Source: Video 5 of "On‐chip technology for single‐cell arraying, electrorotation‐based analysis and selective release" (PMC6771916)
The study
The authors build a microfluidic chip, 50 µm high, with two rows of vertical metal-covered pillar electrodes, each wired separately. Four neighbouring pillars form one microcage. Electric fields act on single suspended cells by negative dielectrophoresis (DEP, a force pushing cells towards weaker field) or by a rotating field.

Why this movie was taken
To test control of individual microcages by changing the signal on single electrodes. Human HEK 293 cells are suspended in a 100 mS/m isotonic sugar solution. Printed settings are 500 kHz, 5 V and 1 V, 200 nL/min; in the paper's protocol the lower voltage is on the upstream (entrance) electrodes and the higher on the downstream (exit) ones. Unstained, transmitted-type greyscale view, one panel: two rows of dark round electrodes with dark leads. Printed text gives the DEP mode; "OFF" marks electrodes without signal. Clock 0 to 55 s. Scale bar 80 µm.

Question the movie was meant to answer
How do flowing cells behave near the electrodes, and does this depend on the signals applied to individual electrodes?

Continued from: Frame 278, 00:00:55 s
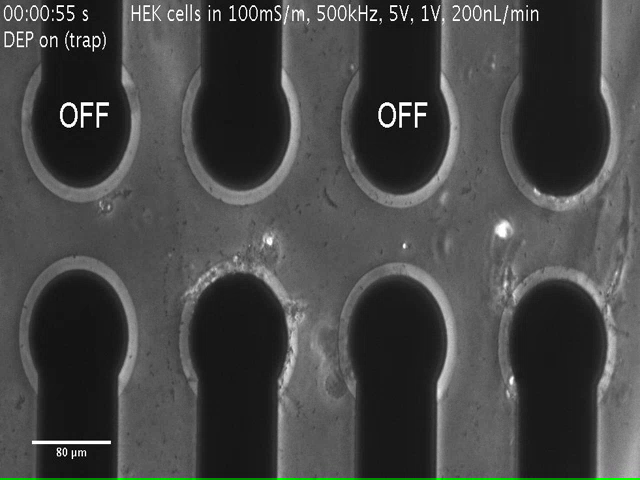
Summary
Suspended HEK 293 cells move by the balance between drag and negative DEP, which probably arises because their insulating membranes make them less polarisable than the medium. From 0 to 10 s, in catch mode, a quickening stream carries a small and a large cell through the entrance gaps, where the pillars are probably at 1 V. By 14–15 s both have slowed to a creep inside separate cages, facing the probable 5 V exit pillars.

At 15 s, trap mode pushes both inward, just past their cage centres, and frees a third cell from the fourth entrance pillar. By 26 s this cell overlaps the large one. From about 23 to 31 s the small cell and the stack, in separate cages, bob by a few µm in step, as two elastic traps loaded by one pulsing stream would. A faint body, probably a cell fragment, crosses the closed entrance of the last cage at 26–28 s and lodges on the stack.

Silencing the first exit pillar at about 31 s releases the small cell, which is gone by about 36 s, while the last cage keeps its pair. Silencing the third at 40 s releases that pair, out of view by about 46 s. A refractile cell never moves, so it is probably stuck. No cell arrives afterwards.

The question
Flowing cells pass the weak entrance, stall before the powered exit and leave beside a silenced pillar, so their behaviour does depend on individual electrodes. For local release the movie answers clearly: the frame at 10 s shows entry, 15 s shows holding, and 40 s shows the first cage emptied while the pair is only starting to leave the last; the frame at 55 s shows both empty of mobile cells. The stream was running during holding: the faint body reached over 100 µm/s in the last entrance gap while the caged cells shifted only a few µm.

Overall the answer is partial. Three cells gave only two release events, no pillar was switched back on, and the electrode voltages come from the protocol. The sign of the force is inferred from movement away from the pillars. A rough single-shell estimate with typical membrane capacitance (7–10 mF/m²) puts the switch to positive DEP below 500 kHz for all but very small cells in 100 mS/m, so the repulsion seen here is not fully explained.

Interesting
1. One cell is just under 30 µm across by the printed bar, about twice the 14–16 µm mean reported for suspended HEK293 cells (PMC10135925). It could be polyploid, multinucleate or swollen. However, a companion movie of electrodes with the same proportions prints half that scale, so two chip sizes or a wrong bar are possible. It is certainly large relative to its neighbours. A calibrated scale, DNA and viability dyes, and size-matched trapping would test this.

2. Surface adhesion differs between cells: one left its pillar as trap mode began, trailing a strand, while the refractile cell never moved. Differences in adhesion proteins, released DNA or cell death could explain this. I am confident of the contrast, not the cause. Viability staining, DNase, surface passivation and voltage ramps at constant flow would help.

3. The overlapping cells slid apart within about 2 s of the third pillar going silent, suggesting that contact for over 10 s built little cell–cell adhesion. Enzymatic detachment or low calcium could have disabled cadherins, but I am unsure because their heights, and so true contact, are unseen. Confocal imaging, varied calcium and contact times, and cadherin blocking would test this.

4. The closed entrance admitted the faint body. Small volume or a leaky membrane would weaken its DEP, so a cage may select for intact cells; this is a guess. Dead-cell dye and beads of known size at fixed flow would test it.

